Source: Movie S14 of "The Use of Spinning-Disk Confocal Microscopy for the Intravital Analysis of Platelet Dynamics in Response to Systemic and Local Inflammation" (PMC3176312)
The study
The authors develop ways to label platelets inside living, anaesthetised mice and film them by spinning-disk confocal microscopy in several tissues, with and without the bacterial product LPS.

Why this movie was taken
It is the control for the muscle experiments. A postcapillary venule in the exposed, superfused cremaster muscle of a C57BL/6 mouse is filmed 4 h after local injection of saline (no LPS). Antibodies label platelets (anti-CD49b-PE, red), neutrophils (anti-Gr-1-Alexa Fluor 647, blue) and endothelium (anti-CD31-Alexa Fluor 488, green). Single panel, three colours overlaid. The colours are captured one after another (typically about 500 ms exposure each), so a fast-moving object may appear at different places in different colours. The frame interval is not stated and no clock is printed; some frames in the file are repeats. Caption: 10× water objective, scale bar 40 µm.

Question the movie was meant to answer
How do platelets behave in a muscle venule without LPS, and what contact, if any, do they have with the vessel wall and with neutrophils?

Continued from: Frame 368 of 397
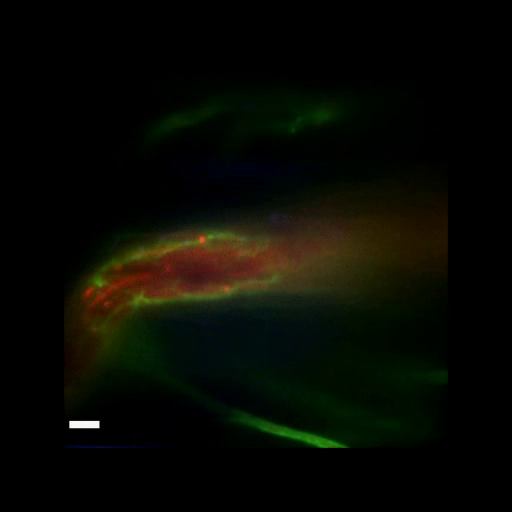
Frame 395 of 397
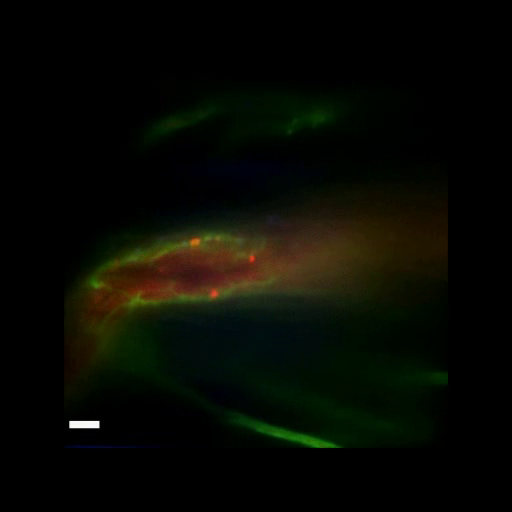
One platelet or small clump is now held on the notch patch while other contacts turn over. I called the spot on the bend side of the CD31 notch only a candidate capture; it now lasts through every new exposure, creeping less than about 10 µm toward the bend. It enlarges and grows a CD49b tail along the wall toward the bend, which is downstream, then becomes compact again. Other platelets may have joined briefly, or part of a clump may have been drawn out and shed by flow. Its CD49b–CD31 overlap fits a stationary contact, although platelets carry CD31 too.

The inner-wall spots shift both toward and away from the bend, favouring successive platelets over one sliding downstream. At the bend, a faint spot at the end of an axial streak brightens, then is gone; the slanted body is lost too, and the long-held outer-bend platelet nearly fades. A far-end site is reoccupied after standing empty. No distinct Gr-1-positive cell accompanies these contacts, and no occluding thrombus forms: without LPS, adhesion here stays sparse and mostly reversible, with only a few platelets held for long.

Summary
Flowing blood carries platelets through this venule, while tethers at the endothelium catch a few and mostly release them. The file holds 66 different exposures, most repeated for six frames; no interval or clock is given, so times are frame numbers. CD49b streaks of about 300 µm (frames 44–49) and 350 µm (170–175) indicate flow of 600–700 µm/s if one body drew each in a single 500 ms exposure. Rolling cells show that blood runs from the far end, round the bend, into the lower limb. Platelets or small clumps sit on the wall at scattered sites. The patch beside the CD31 notch dimmed around 56 and refilled; one wall platelet then stayed through about 40 consecutive exposures (110 to about 356) while neighbours came and went. Another on the outer wall just before the bend lasted more than 30 (176 to about 380). As the notch platelet faded, one was caught about 14 µm away and held to the end. Neutrophils probably rolled along the wall at 1–14, 236–254 and 314–338. No thrombus blocked the lumen. Intact endothelium probably limited growth, while surgery may have caused the weak adhesion; in other exposed cremaster venules, surgery mobilises P-selectin (PMC4396399).

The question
Without LPS, most platelets pass through, and a few touch the endothelium singly or in small groups. Most contacts are brief; at least two are long, so firm single-platelet adhesion also occurs. Most have no distinct Gr-1-positive cell beside them (frames 158–226 and 368–395), so platelets apparently don't need neutrophils to bind. Neutrophil contact looks brief: one roller passed a platelet that stayed (242–254), while another left an inner-wall site empty and may have carried its platelet away (326–332). Apart from a small stationary Gr-1 signal at the far end, no neutrophil clearly arrests for long. In the paper's LPS movie of another cremaster venule (Movie S15), many Gr-1-positive cells stay on the wall, several overlapped by CD49b.

The movie answers the question partly. Turnover, a few durable contacts and the absence of occlusion are clear. Contact durations in seconds, adhesion frequency and true platelet–neutrophil binding are not, because of the unknown interval, sequential colours, focus drift and only one control vessel.

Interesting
1. Platelets repeatedly occupied the same endothelial sites: the CD31 notch throughout, and the outer wall just before the bend (122–146, then from 176). A held platelet there had short-lived neighbours. These may be endothelial junctions or locally activated cells. Confidence is high for repeated occupancy and low for junction preference. Mapping contacts in three dimensions against VE-cadherin, compared with random sites, then blocking P-selectin or von Willebrand factor, would test this.

2. Leukocyte-sized CD49b-positive bodies moved through, one streaking past at speed, about 20 µm across (170–175), and another, about 17 µm across, advancing 80–100 µm per exposure through the bend (134–146) with no clear Gr-1. They could be NK cells, which also carry CD49b, or platelet aggregates. Confidence is high that they exceed one platelet (6–7 µm here), moderate that the second rolled and low about identity. Adding CD41 and NK1.1 labels with faster imaging would separate these.

3. A rolling neutrophil may have collected a wall platelet (326–332): faint CD49b lies at a similar position behind the cell before and after it leaves. This would mean neutrophils can clear weakly held platelets. Confidence is low, because detachment could be coincidental. Simultaneous two-colour imaging, comparing platelet loss with and without passing neutrophils and after PSGL-1 blockade, would test it.

